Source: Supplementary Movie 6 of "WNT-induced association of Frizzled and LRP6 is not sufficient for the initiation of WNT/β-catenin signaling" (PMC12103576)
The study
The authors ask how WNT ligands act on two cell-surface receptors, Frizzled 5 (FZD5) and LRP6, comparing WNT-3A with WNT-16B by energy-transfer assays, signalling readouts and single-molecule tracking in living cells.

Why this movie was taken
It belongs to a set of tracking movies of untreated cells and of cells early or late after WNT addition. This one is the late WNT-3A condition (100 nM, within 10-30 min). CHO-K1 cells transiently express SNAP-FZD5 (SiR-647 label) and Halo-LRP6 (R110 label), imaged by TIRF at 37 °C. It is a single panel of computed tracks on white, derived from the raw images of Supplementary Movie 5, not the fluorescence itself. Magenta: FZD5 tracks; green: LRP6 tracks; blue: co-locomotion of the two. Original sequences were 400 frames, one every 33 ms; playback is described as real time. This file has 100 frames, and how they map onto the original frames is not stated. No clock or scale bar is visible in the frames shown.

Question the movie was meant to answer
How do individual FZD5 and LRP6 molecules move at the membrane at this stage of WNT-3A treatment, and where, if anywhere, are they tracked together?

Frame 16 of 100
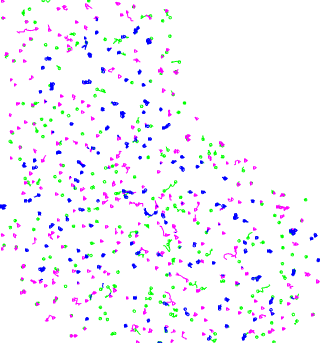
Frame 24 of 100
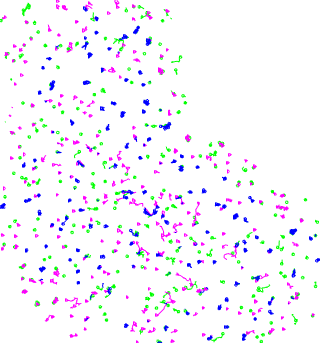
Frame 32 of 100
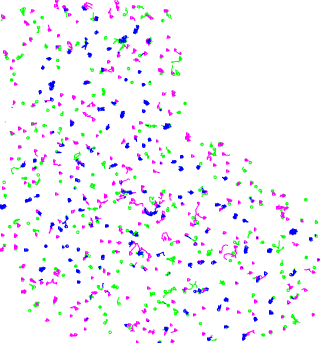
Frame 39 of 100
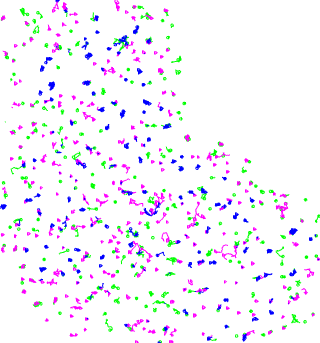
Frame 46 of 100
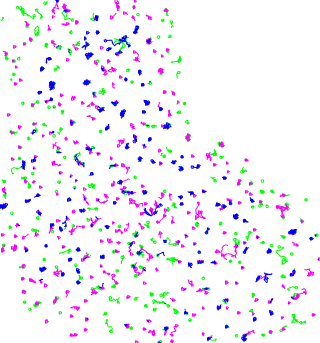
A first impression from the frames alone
A fixed core of co-tracked FZD5-LRP6 sites lasts the whole recording. Frames: many compact co-tracked knots keep the same positions from first to last frame while looser tracks turn over. Earlier measurement: about 79% of sites at frame 16 are still marked at frame 100, against about a third in the untreated cell. Inference: at 10-30 min of WNT-3A, receptors sit in anchored multi-receptor assemblies rather than in freely diffusing one-to-one pairs. One cell per condition, and accumulated track history may inflate persistence.

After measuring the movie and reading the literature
Long-lived, static WNT-3A receptor clusters, already reported
In the one late WNT-3A cell shown, 54 of 88 spots carrying both WNT receptors stayed in place for the 3.3 seconds the clip covers, which fits the confined multi-receptor clusters that the paper itself reports.

Do co-tracked FZD5-LRP6 sites in this late WNT-3A cell form a lasting, fixed core, or does the drawn history only make it look so?

What could not be tested comes first. There is one cell per condition, no label for an anchor such as AP2 or Dishevelled, and no reliable molecule count, because 89% of late two-label sites touch a saturated pixel. One test went against the reading: in the late cell co-tracked LRP6 is not clearly more lasting than LRP6 alone at equal brightness (14/22 vs 23/27; 53/56 vs 4/5), and LRP6-only spots overall are kept at 66%.

Persistence itself is seen. In the tracks 80% of 123 blue sites at frame 16 are still marked at frame 100 (shifted control 18%), and 83% of 86 from frame 1, where there is no history. In the raw film, which matches the tracks frame by frame, 54 of 88 two-label sites remain two-label at the end (control 2.7%), with about half a pixel of movement. The early WNT-3A cell keeps 21 of 43, the late WNT-16B cell 3 of 17, the untreated cell 0 of 12. History is therefore not the cause.

Three parts of the observation change. The clip lasts 3.3 s, a quarter of a 400-frame acquisition. Lasting sites lie nearer the cell edge, not away from it (2.3 vs 4.2 um, p=0.005). And persistence goes with brightness in this cell (46/56 bright, 8/32 dim), though not in the early one (8/15 vs 13/28). Bleaching or a detection threshold could give that split.

The interpretation is partly supported. Stable, confined sites are seen in 2 of 2 WNT-3A cells. That they hold several receptors rests on the authors' bleaching steps, with about 20% monomers, not on my measurement. What holds them is untested, and "rather than one-to-one pairs" is too absolute. Part of the effect may be general slowing of receptors, which the paper also plots.

The paper already says this: co-confinement, koff 0.3 per s with interaction times reaching the observation limit, and clusters with WNT-3A but not WNT-16B, repeated with LRP6-5A and summarised in its model. Stable Wnt8-Lrp6 clusters in zebrafish and AP2-dependent LRP6 clustering are related. What is left is a per-site survival figure from one late cell, and a weak lead that bright and dim sites differ in lifetime. The finding is real in outline but ordinary.

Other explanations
1. Track history inflates persistence. Rejected as the main cause: 54/88 kept in raw fluorescence, 82.6% from frame 1 in tracks. It may contribute to 80% vs 61%. Main cause 0.05.
2. Bright spots are simply detected longer (more dyes, slower loss below threshold). Supported as a contributor: 46/56 bright vs 8/32 dim in the late cell, and brightness-matched LRP6-only spots do as well. Against it as sole cause: in the 1-2x class LRP6-only spots are kept 23/27 late vs 30/97 untreated, though brightness units differ between cells. Contributor 0.7, sole cause 0.15.
3. General slowing of receptors in the treated cell rather than a property of co-tracked sites. Supported by 66% retention of LRP6-only spots (untreated 25%) and by the paper's shift to immobile diffusion (Supp. Fig. 10). Compatible with clustering; 0.4 as a contributor. Unlabelled or undetected partners could also sit in 'single-label' spots.
4. Random overlap. Rejected: shift controls 2.7%.
5. Two-colour debris or autofluorescent vesicles. Disfavoured: spots sit in the footprint and the paper sees the change in 25 and 22 WNT-3A cells; the on/off-site fading match is weakened by saturation. 0.07.
6. Cell-to-cell expression difference. Not excluded with one cell per condition; the paper's cell counts argue against it. 0.05.
7. Clathrin coats or a DVL scaffold as anchor: untested here.

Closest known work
PMC12103576 (source, opened): nearest known; same receptors, ligand and movies, more cells. It reports lasting co-confined higher-order clusters through koff, co-confinement and bleaching steps; left over is only a per-site survival number from one late cell. PMC4163645 (opened, passages): stable Wnt8 clusters inducing Lrp6 aggregates in zebrafish, the main part staying at the membrane; no single-molecule tracking in the passages read. PMC12095580 (opened, passages): AP2 binding by LRP6 and a model of clustering in clathrin-coated locales; a possible anchor. PMC5925569 (not opened, abstract opening only): diffusion of Wnt3A itself.

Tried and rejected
Scoring blue sites against the 90th percentile of 5-px maxima at random points: only 29% of frame-1 sites and 23% of frame-16 sites passed for both labels (20% and 16% by frames 96-100); judged unsuitable because the control maximum often catches bright clusters (inference), and replaced by spot detection with shift controls. It is nevertheless a lower figure than the one I keep.
Selective loss of FZD5 from sites: not detected, but saturation at sites limits this.
Brightness-matched advantage of co-tracked sites: not seen for LRP6 in the late cell; seen for FZD5 1-2x late (35/48 vs 7/18, p=0.02) and LRP6 1-2x early (24/25 vs 19/33, p=0.0008) (14 comparisons with p values, uncorrected).
Folder other17 (Movie 4 by folder numbering): 83% of 58 frame-16 sites kept, but does not register to raw Movie 3 (0.07 vs 0.65 for Movie 6/5), so not counted. Folder other7 (Movie 12, beta2AR-LRP6, by numbering): 37% of 46 kept, unverified.

